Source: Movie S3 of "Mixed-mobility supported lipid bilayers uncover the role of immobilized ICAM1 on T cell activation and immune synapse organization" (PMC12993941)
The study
The authors ask how anchoring of the adhesion ligand ICAM1 affects human CD8+ T cells, using artificial lipid bilayers and engineered target cells.

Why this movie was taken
It is part of the cell-cell test. Targets are CombiCells: CHO cells lacking endogenous ICAM1, carrying a surface anchor loaded with CD19 (0.0001 µM). They express human full-length ICAM1 (ICAM1-FL) or a truncated form without the cytoplasmic domain (ICAM1-TL), designed to lose its link to the cytoskeleton. Unlabelled-in-this-movie CD8+ T cells are co-cultured with them. A CD3/CD19 bispecific T cell engager (BiTE, 0.1 µg/ml) is present or absent; the panels marked "ctrl" are taken to be those without it. Top row: CFSE-labelled CombiCells (cyan). Bottom row: fluorescent Annexin-V (magenta), which marks dying cells. Columns, left to right: ICAM1-FL, ICAM1-TL, ICAM1-FL ctrl, ICAM1-TL ctrl. One frame every 15 min, 0 to 930 min (printed clock). Scale bar 500 µm.

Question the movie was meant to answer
How do the target cells and the Annexin-V signal change over time in each of the four conditions, and do the conditions differ?

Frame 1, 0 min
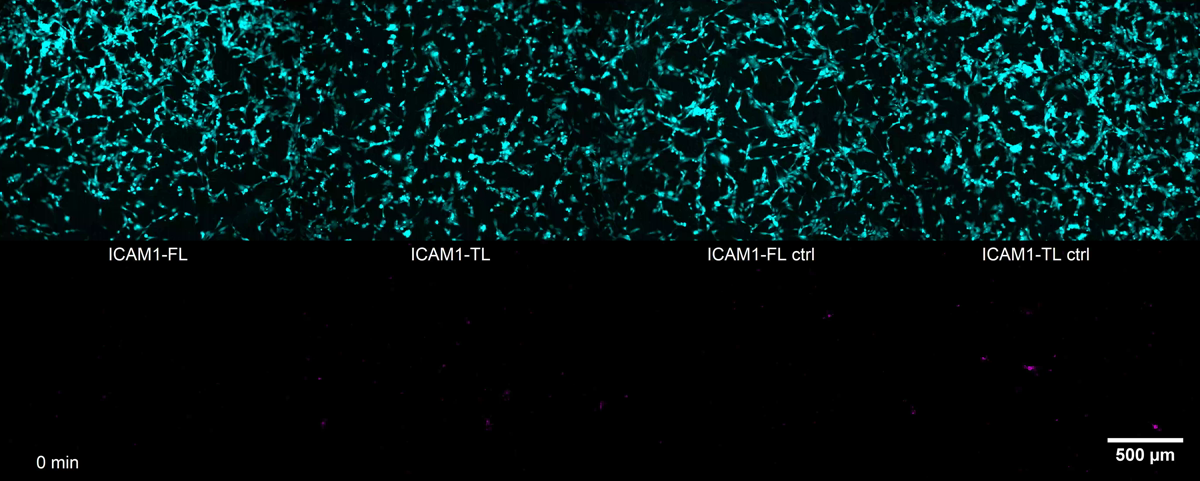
The CHO targets are adherent and largely intact at the start, so the killing test begins from a nearly death-free baseline. In all four conditions CFSE fills elongated, spread cells joined in branching strands. Some are rounded, which could mean incomplete spreading, mitosis or stress. Annexin-V, which binds phosphatidylserine exposed on dying cells, marks only scattered spots. The few brightest are in ICAM1-TL ctrl, so they probably reflect background death rather than BiTE-directed killing.

The CD8+ T cells are unlabelled and can be judged only by their effect. The BiTE should bridge their CD3 to CD19 on the target, triggering the T cell receptor, while LFA-1 grips ICAM1. In other work, that adhesion helps build a synapse through which perforin and granzymes are delivered. Full-length ICAM1 can couple through its tail to cortical actin and resist the T cell's pull, which favours LFA-1 activation; the truncated form should give way more easily. With so little CD19 loaded, that mechanical help may matter more.

The experiment asks whether losing the anchor weakens killing, with the controls showing death without the BiTE. Target density is uneven, notably within ICAM1-FL and between columns, so each condition is best compared with its own start.

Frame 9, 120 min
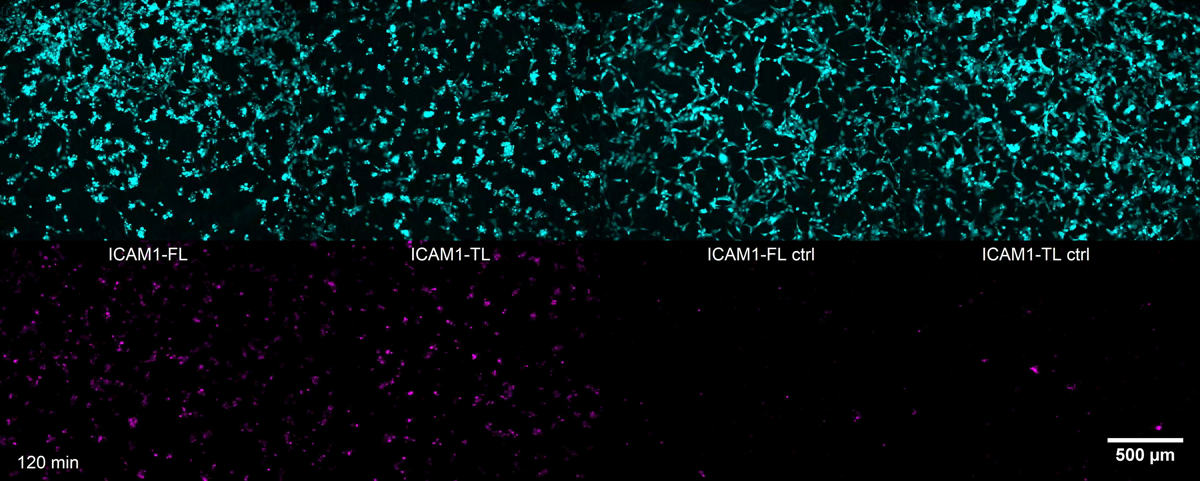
With the BiTE present, the T cells are now attacking both target types. In ICAM1-FL and ICAM1-TL the CHO cells retract, round up and gather into compact clumps, breaking up their strands. Rounding is already evident in ICAM1-FL by 45 min, when Annexin-V is still sparse; Annexin-V spots then multiply in both conditions through 120 min. Cells in both controls stay spread and linked, with Annexin-V near baseline, so this response depends on the BiTE rather than on culture conditions.

Granzyme-activated caspases probably dismantle the targets' cytoskeleton and adhesions and expose phosphatidylserine. T cell pulling could add to the clumping, and some Annexin-V may mark activated or dying T cells. CFSE remains bright in the clumps, so most targets have not yet lost their contents.

The two ICAM1 forms show no clear difference by eye: losing the tail has not prevented early killing, though a modest effect would need counting.

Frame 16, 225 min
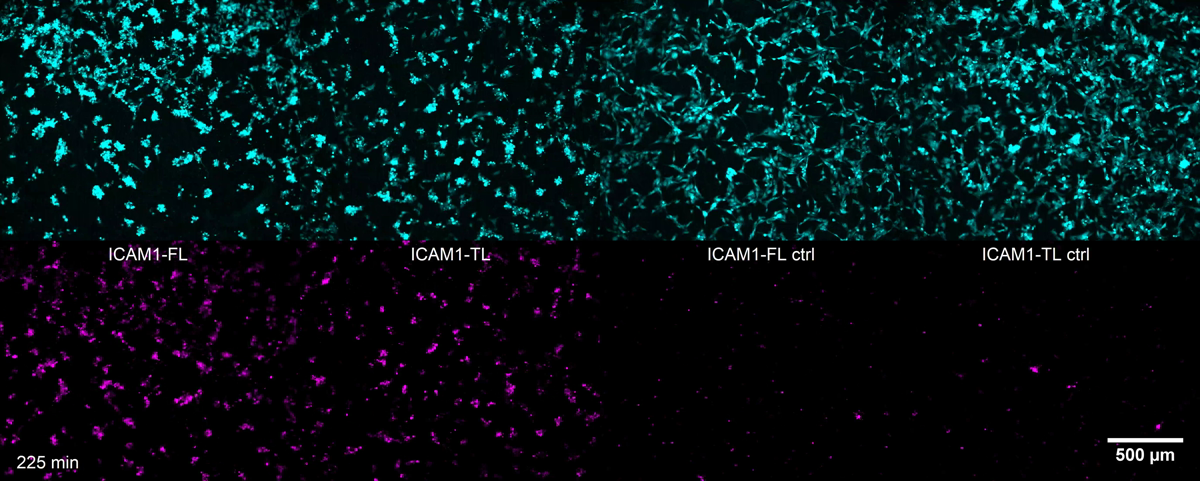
Killing has moved from early injury to widespread phosphatidylserine exposure in both BiTE conditions. Annexin-V rises steadily from small separate spots to larger patches that lie over the CFSE clumps, so many of the targets that rounded up earlier are now probably dying together. This supports the earlier order, with loss of adhesion coming before strong Annexin-V binding.

Neighbouring ICAM1-FL targets also draw together into fewer, denser clumps. Dying cells probably let go of the substrate while motile T cells tug on them; activated T cells clustering through LFA-1 and ICAM1 could add to this. In the crowded part of ICAM1-FL, compaction lags and Annexin-V per target is about half that of the sparse part, perhaps because each T cell faces more targets. CFSE persists, so wholesale leakage has not occurred.

Where the two forms began at similar density, ICAM1-FL has now pulled ahead. Its target-covered area has fallen by about a third, against under a fifth in ICAM1-TL, and its Annexin-V per starting target area is roughly a third higher. That fits more effective attack on tail-anchored ICAM1, though local T cell numbers are unknown. Controls keep moving and spreading with only sparse Annexin-V, so the targets remain viable without BiTE.

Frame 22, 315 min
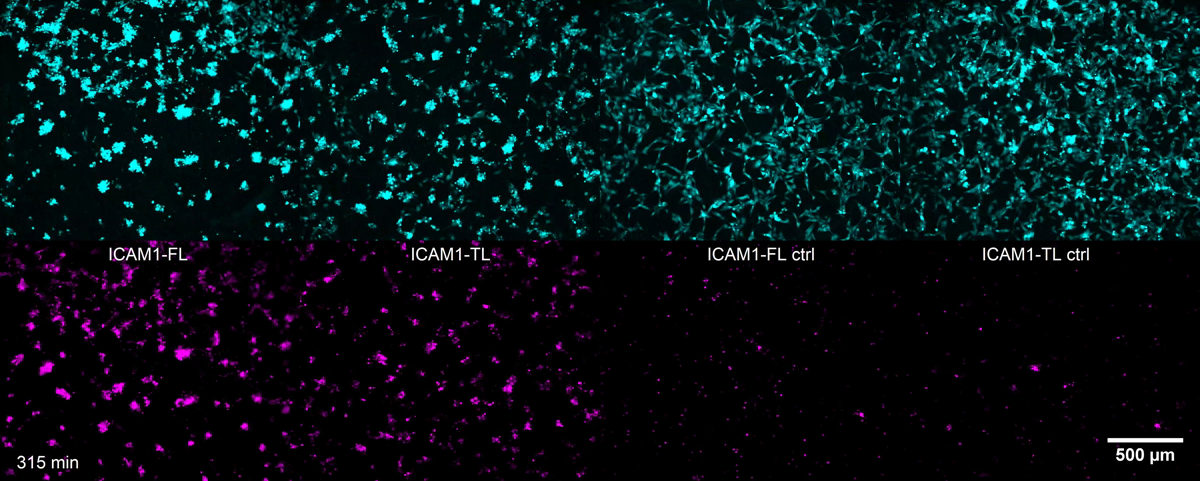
Killing continues in both BiTE conditions, and the ICAM1-FL targets keep their lead. Their isolated clumps fuse and tighten mainly up to about 285 min, when two large neighbours join, while Annexin-V on them keeps brightening into large, solid patches. Phosphatidylserine exposure therefore outlasts most of the gathering, probably because more cells within each clump enter apoptosis and those already dying bind more Annexin-V.

The crowded ICAM1-FL region, which lagged earlier, now also breaks into clumps and gains Annexin-V, though still more weakly. That fits delayed killing by T cells spread across more targets, rather than resistance.

ICAM1-TL targets are clearly dying too. Per starting target, their Annexin-V climbs about as fast over this interval as in equally sparse ICAM1-FL, but from a lower level, and they keep about 80% of their initial cover against roughly 55%. Tail-anchored ICAM1 may let T cells pull harder and trigger more effectively. Much of the difference in total Annexin-V, however, comes from ICAM1-FL starting with about half again as many target-covered areas.

Control targets remain spread and linked. Their faint Annexin-V spots roughly double, and are most numerous in ICAM1-FL ctrl, where more than half of the small ones lie away from CFSE-bright cells. Many are therefore probably dying T cells or debris rather than targets.

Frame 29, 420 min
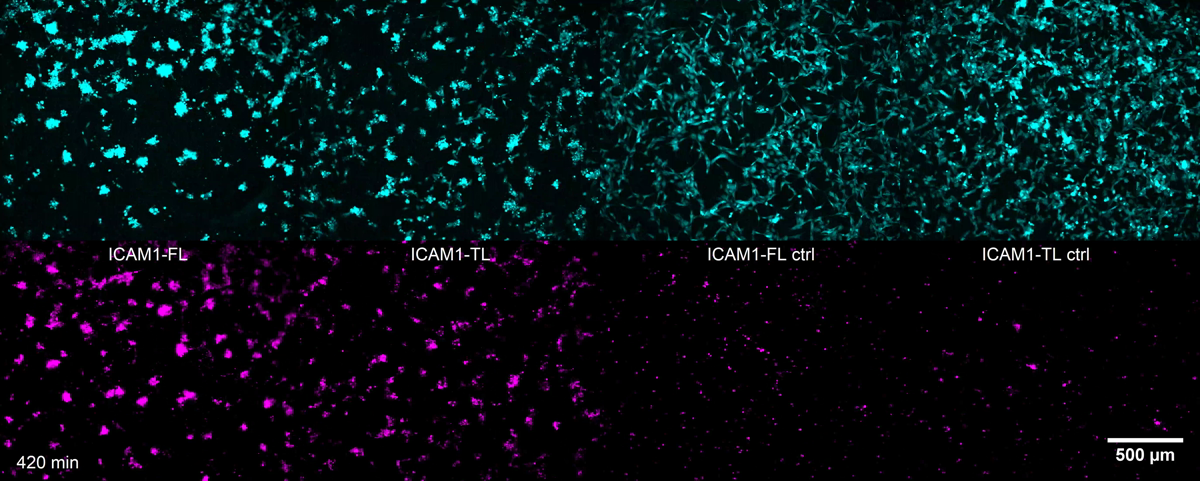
Killing in ICAM1-FL is now consolidating rather than spreading to new territory. Most isolated target clumps keep their size and their Annexin-V has levelled off, although a few neighbours still merge. The crowded region changes most: by about 390 min its loose strands have drawn into denser clumps, and Annexin-V per target there gains about a quarter. This supports delayed killing there, not resistance. Probably T cells reach further targets in turn, while dying cells lose their hold and are pulled together.

CFSE still fills the corpses, but the total across ICAM1-FL is down by about a third since the start, against a tenth in the controls. Some leakage or loss of dead cells is therefore likely, although tight packing and saturated signal hide part of what remains.

ICAM1-TL targets remain in smaller, looser clumps and keep more than three quarters of their starting cover. Their Annexin-V still rises by about a tenth, so per target they are catching up with the sparse ICAM1-FL region. Slower killing with the unanchored form could explain this, and weaker pulling would fit the persistent spreading.

Control targets keep their spread network. Small Annexin-V spots increase slowly, mostly in ICAM1-FL ctrl, without network collapse, which fits scattered background death of targets or T cells.

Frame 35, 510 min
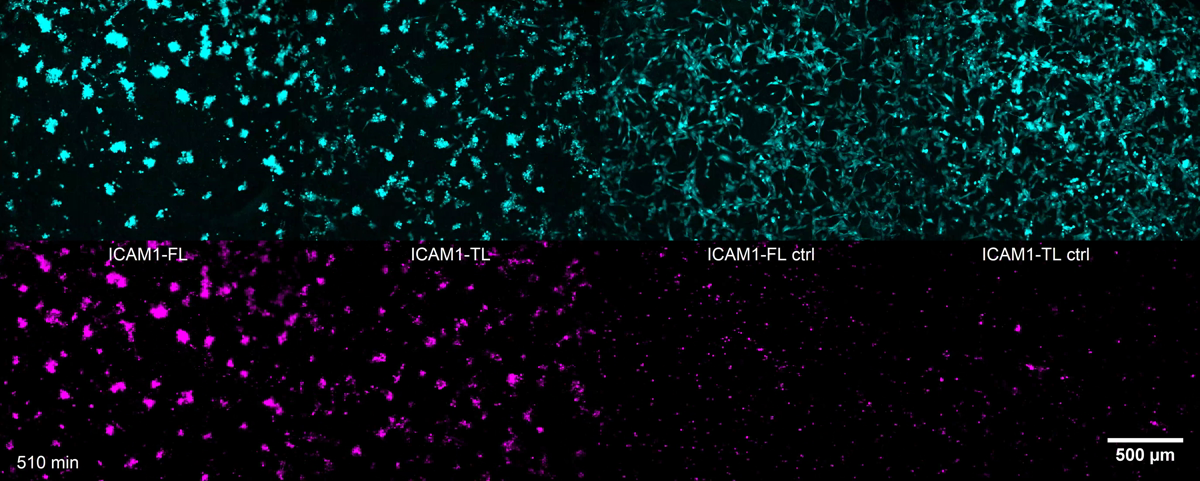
Targets in ICAM1-FL that already expose phosphatidylserine are still being drawn together. In the crowded region, an Annexin-V-positive chain shortens into an arc by about 450 min and then a compact patch, while a neighbouring U-shaped strand folds into a dense column. Apoptotic cells are unlikely to power this for long, so T cells clinging to them, or living targets still in the clump, probably do the pulling; weakened attachment would let clumps move as units. Most isolated clumps barely change, keeping both CFSE and Annexin-V, which suggests that killing there is nearly complete, though saturation could hide further gains.

ICAM1-TL targets tighten slightly, but their clumps and Annexin-V patches stay smaller. Some dim, loosely linked cells remain between them with little Annexin-V and may be survivors. This fits weaker or slower killing without the tail, with target density still a confounder.

Control targets keep their spread network and sparse Annexin-V, so collapse still depends on the BiTE.

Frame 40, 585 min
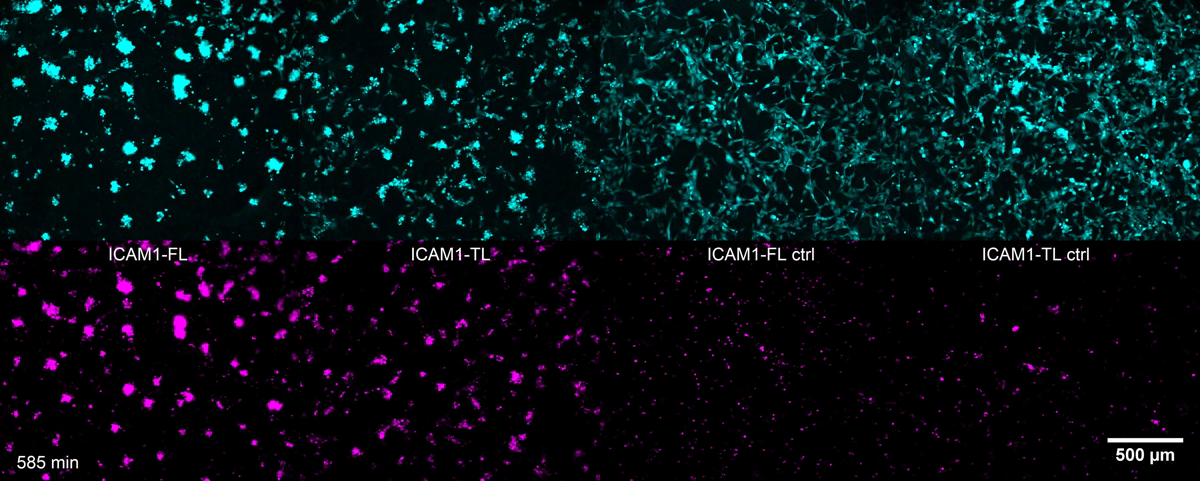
Whole clumps of dying ICAM1-FL targets can still travel and join. Two large neighbours, both already strongly Annexin-V-positive, close their gap, meet at about 540 min and are fused by 555 min; the pair then pivots as a unit through 585 min. Such movement implies that the targets have lost most of their hold on the substrate. Nearby clumps stay almost in place, so local pulling, probably by motile T cells bound to both clumps, explains this better than general fluid drift, although loose clumps could be nudged locally. Joining enlarges the Annexin-V patch without requiring new deaths, so patch size overstates ongoing killing.

In the crowded region, Annexin-V-positive strands also break and shorten into compact masses, continuing the late collapse there.

ICAM1-TL targets change little: clumps stay small and Annexin-V modest, with dim linked cells still between them. Control networks remain spread with sparse Annexin-V, so their targets are still mostly viable.

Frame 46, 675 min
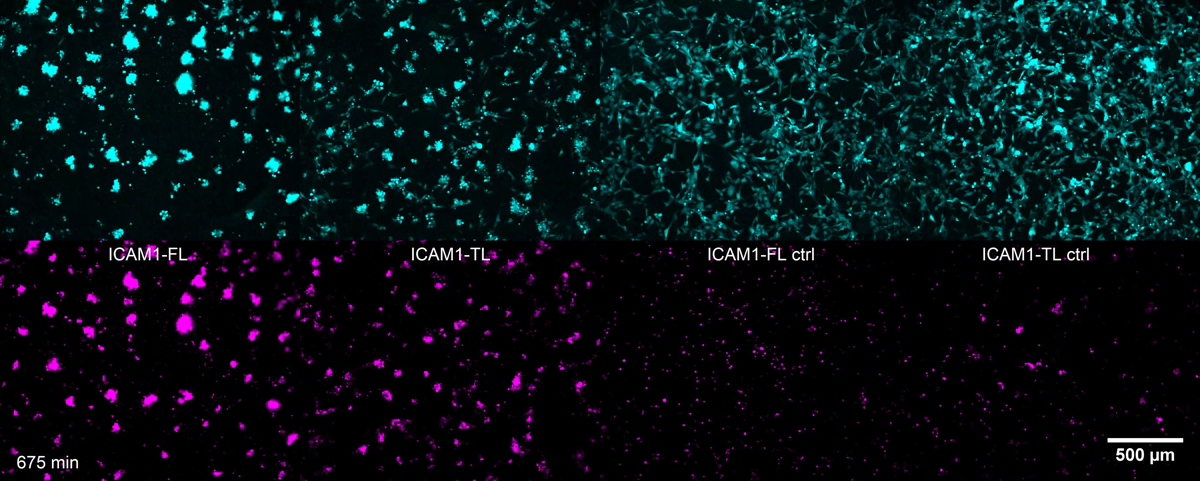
The dying ICAM1-FL targets are now mainly being rearranged, with little sign of new killing. The pair that fused earlier loses its elongated, two-part outline and rounds into one compact mass by about 630 min, then holds that form. Its cells must still be able to shift past one another, probably drawn together by T cells within the clump. In the crowded region, an Annexin-V-positive tail shortens into its neighbouring clump between 660 and 675 min.

Movement is not always inward. Farther away, a small clump joins its neighbour by about 660 min, while the larger clump beside them moves roughly 100 µm the other way, mostly between 630 and 660 min. Different local pulls, probably from T cells, explain this better than one common flow, although loose clumps could still be nudged.

ICAM1-TL targets stay in smaller clumps with modest Annexin-V, and dim linked cells persist. Control networks remain spread with sparse Annexin-V, so the contrast between conditions is essentially unchanged.

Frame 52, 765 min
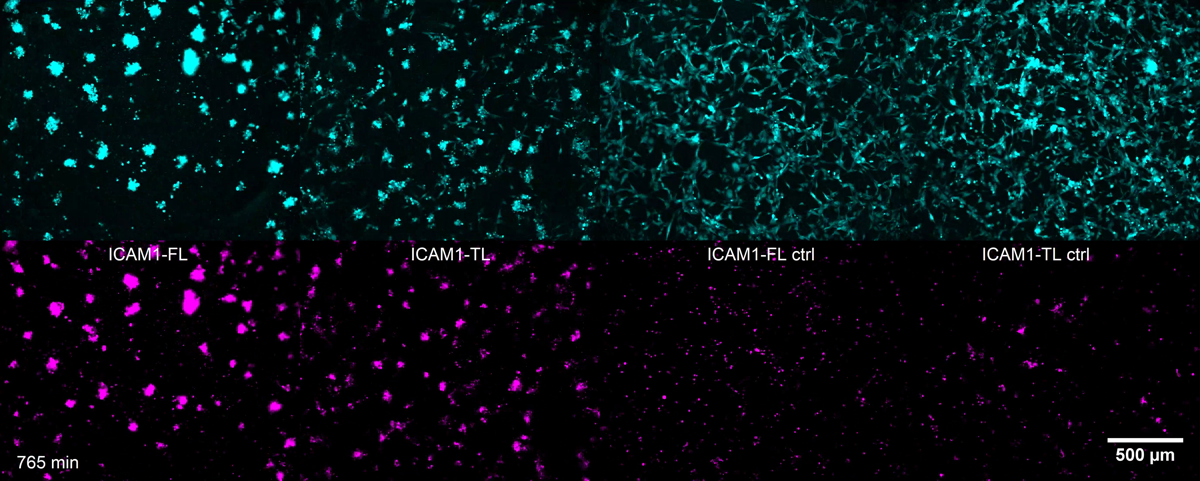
The dying ICAM1-FL targets are still being gathered long after their phosphatidylserine exposure became widespread. The large mass that rounded up earlier stays nearly still until 720 min, then shifts roughly 100 µm toward a smaller neighbour and touches it by 735 min. The two become one elongated Annexin-V-positive body by 765 min. Clumps close by hardly move, which again favours a local pull over a common flow. At about 6 µm per minute, the pace is well below the roughly 15 µm per minute of human T cells crawling on ICAM1 (PMC3153890). T cells linked across the gap, perhaps through LFA-1 and ICAM1, are therefore plausible movers, though a local nudge remains possible.

Another clump loosens into an elongated cluster instead, so cohesion is not permanent. Neither change requires new killing.

ICAM1-TL targets keep smaller, looser clumps and a steady Annexin-V signal, but thin, dim spread cells are becoming more common between them. These may be survivors respreading now that attack has eased. Control networks stay spread with scattered Annexin-V, so most of those targets still appear viable.

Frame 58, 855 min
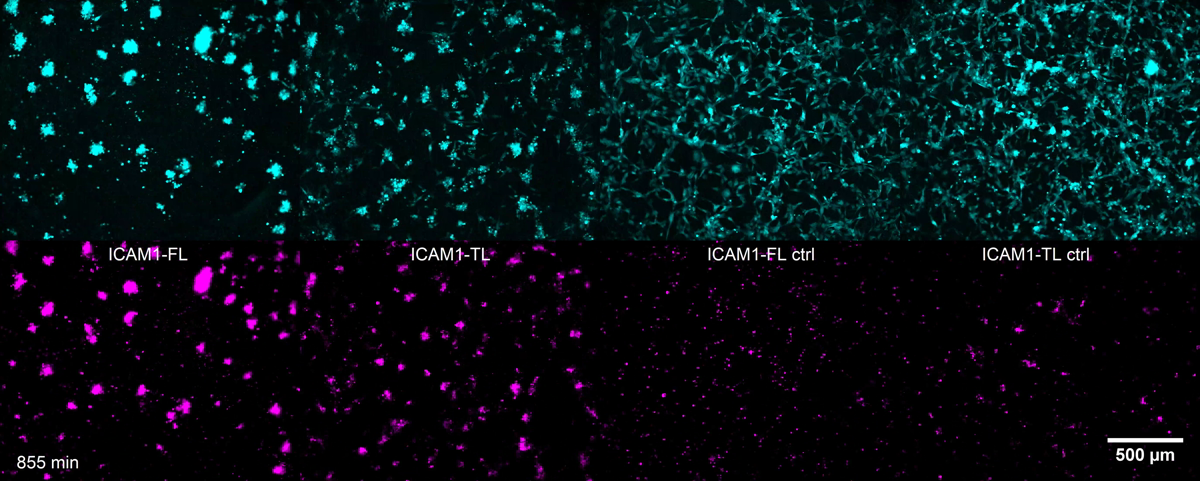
Dying ICAM1-FL targets keep coalescing, again by moving as whole clumps. The elongated mass formed earlier stays in place until 780 min, then shifts roughly 80 µm and meets its neighbour by 795 min. By 840 min the joined pair has become one compact, Annexin-V-positive body, so bound cells can still slide past one another. As before, T cells gripping both clumps probably pull them together, and the larger patch needs no new deaths.

Elsewhere, one clump loosens and trails small CFSE-positive cells or fragments toward a second clump, which then leaves sideways. It covers about 175 µm between 840 and 855 min and ends beside a third. At roughly 12 µm per minute it nearly matches free human T cells on ICAM1, about 15 µm per minute (PMC3153890). That is fast for T cells hauling a whole clump, so detachment and local fluid motion could contribute.

ICAM1-TL clumps also fuse with neighbours in places, so merging does not need the ICAM1 tail. Between them, thin, dim spread cells with little Annexin-V keep increasing, probably survivors that are respreading or dividing. Control targets remain spread and networked with scattered Annexin-V, so widespread collapse still requires the BiTE.

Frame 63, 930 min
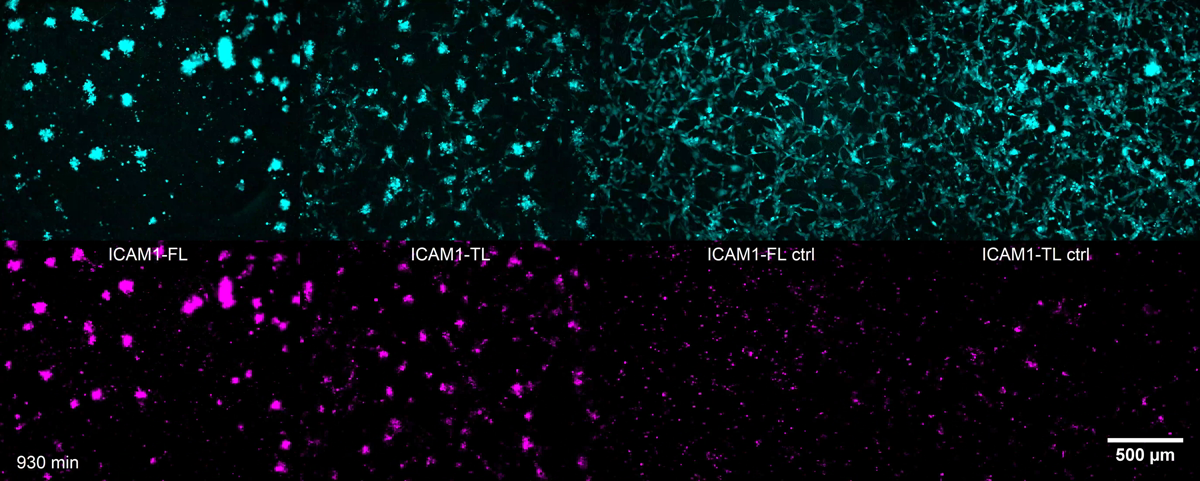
Dying ICAM1-FL targets end the movie still being regrouped, not visibly spreading death to new territory. The joined clumps near the crowded region's edge close into a ring by 870 min, then travel together roughly 650 µm, gathering a smaller clump at about 900 min and ending beside the largest mass, which has absorbed a neighbour. Annexin-V goes with them.

The cluster keeps one general direction and reaches about 15 µm per minute before slowing. That equals a freely crawling human T cell (PMC3153890), fast for T cells dragging so large a load, so a detached cluster carried by a local current is plausible. A broad flow is not: most clumps shift only about 15 µm per frame, small fragments beside the path stay put, and another clump moves about 130 µm the opposite way between 885 and 900 min. T cell pulling and local eddies both remain open.

ICAM1-TL targets keep smaller clumps and a steady Annexin-V signal, and their thin, dim spread cells are now at their most extensive, while controls remain networked with scattered Annexin-V. Strong killing therefore depends on the BiTE. It looks more complete with full-length ICAM1, consistent with anchored adhesion helping T cells, but density, clumping and unseen T cells leave the size of that advantage uncertain.

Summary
The BiTE links CD3 on T cells to CD19 on CHO targets, while LFA-1 binding to ICAM1 is expected to stabilise the contact; the unlabelled T cells are judged only by their effects. At 0 min, targets form spread networks with almost no Annexin-V. With BiTE, they round up from about 45 min and clump by 120 min, while Annexin-V multiplies. By 225 to 315 min, phosphatidylserine exposure is widespread, so loss of spreading precedes strong Annexin-V binding. Granzyme-driven apoptosis is the probable cause.

ICAM1-FL Annexin-V levels off by about 420 min in its sparse region and by about 510 to 585 min in its crowded region, which collapses later and forms the largest clumps. Clumps fuse throughout, as at 285 min, and from about 540 min they also travel, enlarging patches without requiring new deaths. Total CFSE ends near 45% of its start, against 66% in ICAM1-TL and about 85% in controls, although packing and saturation hide some of it. ICAM1-TL targets also die and merge, but in looser clumps, and thin, dim, spread cells increase between them from about 585 min. Both controls keep spread networks throughout, with only slowly accumulating small Annexin-V spots.

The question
The movie answers partly. It clearly shows that network collapse and strong Annexin-V gain occur only in the panels with BiTE: compare 0 and 315 min, then 930 min. Both ICAM1 forms permit killing. The larger total Annexin-V in ICAM1-FL is mostly explained by its having about half again as much target cover at the start, so it is weak evidence by itself.

Regions that began at similar density are fairer. They match at 120 min, but by 225 min ICAM1-FL has about a third more Annexin-V per starting target area, and its target cover is 67% of the start against 83%. The Annexin-V lead later closes, while the cover gap persists, at about 33% against 59% at 930 min. This supports faster and more complete target collapse with full-length ICAM1. Clumping, saturation and unlabelled T cells of unknown local number prevent a firm measure, and one field per condition shows no replication. The mechanism, cytoskeletal anchoring, is not tested directly.

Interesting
Spread, dim ICAM1-TL cells cover nearly twice as much area at 930 min as at 315 min, while sparse ICAM1-FL shows no such gain. Survivors may be respreading or dividing after escaping attack. Confidence is moderate; tracking nuclear-labelled targets and adding fresh T cells or BiTE would separate recovery, division and resistance.

ICAM1-FL clumps merge and travel long after becoming Annexin-V-positive, one cluster by about 650 µm at up to 15 µm per minute, the pace of free human T cells on ICAM1 (PMC3153890). Neighbours stay still and one moves the opposite way, so broad flow is unlikely, but T cell pulling and local eddies remain open. Labelled T cells, late LFA-1 blockade and tracer beads would test this.

Small Annexin-V spots accumulate without network collapse in controls, about twice as many in ICAM1-FL ctrl by 930 min. More than half of the small ones there lie off CFSE-bright targets, so dying T cells or debris are likely, though occasional target deaths and some BiTE-independent, ICAM1-dependent contact remain possible. The rise is clear, but the difference between single control fields is weak evidence. Labelled T cells, target-only wells and replicate counts would identify the source.

